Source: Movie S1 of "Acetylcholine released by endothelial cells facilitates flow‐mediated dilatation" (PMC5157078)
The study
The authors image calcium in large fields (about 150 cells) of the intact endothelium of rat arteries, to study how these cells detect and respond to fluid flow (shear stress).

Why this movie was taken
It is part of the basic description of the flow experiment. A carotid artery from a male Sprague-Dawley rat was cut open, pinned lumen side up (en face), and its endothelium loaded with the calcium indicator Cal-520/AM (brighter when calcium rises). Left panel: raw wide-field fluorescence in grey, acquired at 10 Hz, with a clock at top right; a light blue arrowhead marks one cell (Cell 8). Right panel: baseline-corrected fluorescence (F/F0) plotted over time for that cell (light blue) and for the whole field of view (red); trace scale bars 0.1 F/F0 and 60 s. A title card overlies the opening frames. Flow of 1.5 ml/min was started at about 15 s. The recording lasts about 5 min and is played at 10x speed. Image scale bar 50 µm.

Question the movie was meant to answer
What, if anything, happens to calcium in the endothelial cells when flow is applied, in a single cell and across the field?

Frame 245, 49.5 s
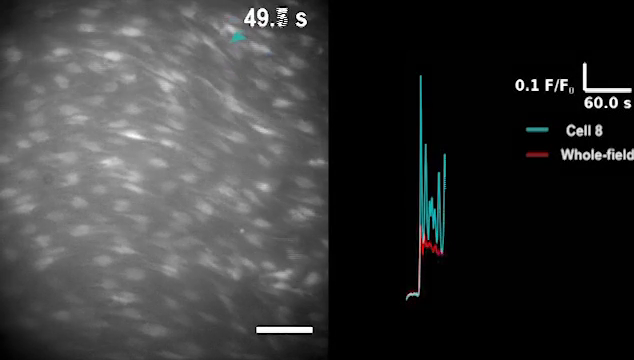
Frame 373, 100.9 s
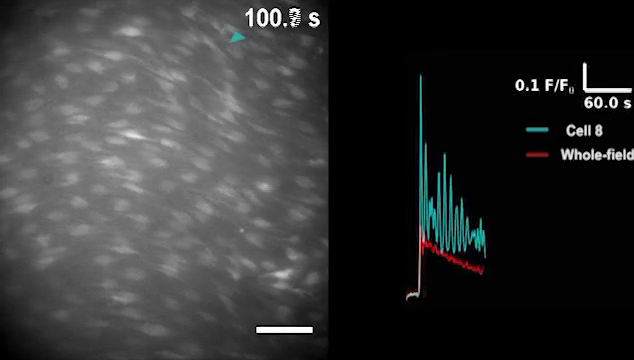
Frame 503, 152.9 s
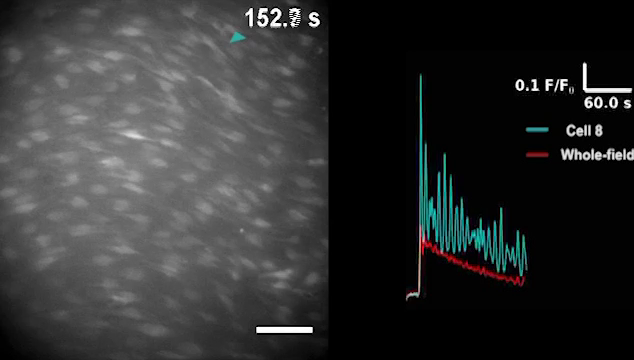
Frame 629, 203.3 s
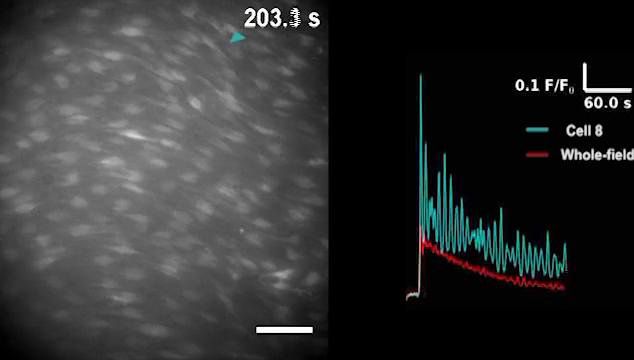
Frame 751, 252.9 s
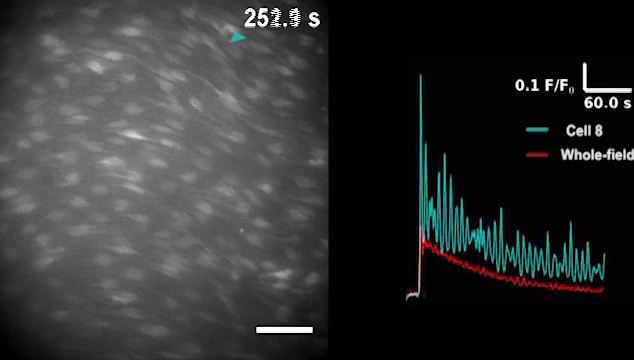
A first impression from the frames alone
Spike interval is nearly preserved while spike size falls to about a third. Seen: Cell 8 keeps spiking roughly every 7 to 8 s while its peaks shrink from about 0.5 F/F0 near 49.5 s to about 0.12 at the end. Measured earlier in 56 cell bodies: late spikes were about a third of early ones, but intervals lengthened only about 14%. Known: weaker IP3 drive often lengthens the interval between store-release spikes, so fading stimulus alone would be expected to slow them. Inference: timing may be set by store refilling or IP3-receptor recovery, while IP3 level, store content or the number of active release sites sets size. Dye loss and shared light also affect apparent size, but probably not by threefold.

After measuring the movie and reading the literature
Flow-driven calcium spikes shrink more than they slow
In one artery filmed for five minutes of flow, calcium spikes became smaller in 55 of 58 repeatedly spiking cells, while the time between spikes changed by 15 per cent or less in only 33 of the 58, so shrinking is general but a preserved rhythm is not.

Three tests the claim needs could not be run: raw 10 Hz data, a no-flow control with the same dye dimming, and partial block of store pumps or IP3 receptors. The cause in this movie is therefore untested. One test came out against the claim: counted from flow onset, the interval stayed within 15% in only 15 of 72 cells.

When flow starts over a rat carotid artery, endothelial cells fire repeated calcium spikes. The first reader saw these shrink to about a third while keeping their rhythm. I remeasured cell bodies with local background removed, choosing cells by early activity only.

Shrinking is seen. From 34-94 s to 238-298 s size fell in 55 of 58 cells (median 0.41). Interval stayed within 15% in 33 of 58 and grew by more than 30% in 10 (median 1.09). Size changed more than interval in 57 of 58; intervals lengthened in full proportion in 3. A stricter threshold loses 14 of 67 cells late and makes this 44 of 53 and 10 of 53. A threshold-free spectral period agrees, 1.09. Early on both change: 5.6 to 8.1 s from 20-30 s to the end.

Shrinking repeats in both other carotid movies measured. Steady interval repeats in S8 (40 of 63 and 34 of 53 cells) but not in S3 (31 of 86). The paper's own Fig 1D cell also spaces out.

The first reader argued that a fading stimulus should mainly slow the spikes, so timing must be set separately. S3 tests this within cells. Compared with acetylcholine, flow alone gave smaller spikes in 82 of 96 and longer intervals in 88 of 96. During the later decline the counts are 123 and 128 of 129. Stimulus moves both, size usually more, though at a stricter threshold this is only 30 of 49 and 39 of 56. So no separate clock is needed; falling drive or partial store depletion would do, and these movies cannot tell them apart. A larger spike is followed by a longer gap, which hints at recovery, but longer gaps do not yield larger spikes. Dye loss may add about 10%: fluorescence sinks below baseline under atropine.

The paper counts frequency and size in the first minute and plots longer traces without comparing them. Shrinking spikes with lengthening intervals are described for many cell types, and in HeLa cells size decay can change without frequency. What is left as new is the per-cell count in native endothelium under flow, from three recordings in two further movies and this one. Low to moderate interest.

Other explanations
Store refilling or IP3-receptor recovery sets timing independently of drive (first reader): about 12%. For: larger spike then longer gap. Against: interval shifted with ACh in 88/96 S3 cells, and waiting longer did not give larger spikes. Dye loss, bleaching or shared light as main cause: about 5%. It may add about 10%: under atropine F fell from 0.991 to 0.911 of baseline in S8, and Fig 15A drifts below baseline. It cannot give a 0.41 ratio, background subtraction changes nothing (0.44 v 0.45), and ACh restored size in S3. Focus drift: <3%. Detection bias: <5% as cause, but it matters for counts: raising the S1 threshold to 0.04 loses 14 of 67 cells late and moves medians to 0.50 and 1.12. Extra small peaks could hold intervals short in some cells; the spectral period (1.09) argues against this as the general answer.

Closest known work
Nearest: PMC10754692 (opened), which says many cell types show, after stimulus onset, gradually lengthening intervals and gradually falling spike amplitude, and models intervals by store depletion (HEK data). Same: both trends. Left as new: per-cell counts in native carotid endothelium under flow showing size changes more than interval. PMC3903530 (opened): in HeLa cells PLC-beta1 knockdown speeds amplitude decay with similar frequency, PLC-beta4 knockdown lowers frequency; same dissociation, different cells and stimulus. PMC12373179 (opened): HEK293, mostly weak correlation of interval with the next amplitude, as here. PMC4836367 (opened): same group, ACh dose grades response amplitude in each endothelial cell; no late interval analysis in the passages read. PMC7139994, PMC11727411: search results only, not opened.

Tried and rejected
Rejected as sole cause: survivor selection, shared light, drift, threshold choice, bleaching. 'Longer wait gives a bigger spike' was tested and not found. 'Interval preserved from flow onset' was tested and failed (15/72). S3 clipping: 3.9% of ACh-phase samples saturated; unclipped cells alone give the same result, 70/76 smaller and 68/76 longer interval before ACh. The S3 movie label still says ACh at 270 s while Fig 3F ends ACh earlier, so 'washout' for the late decline is inference. Cannot be run here: raw 10 Hz data, no-flow dimming control for S1, partial SERCA/IP3-receptor inhibition, graded ACh.

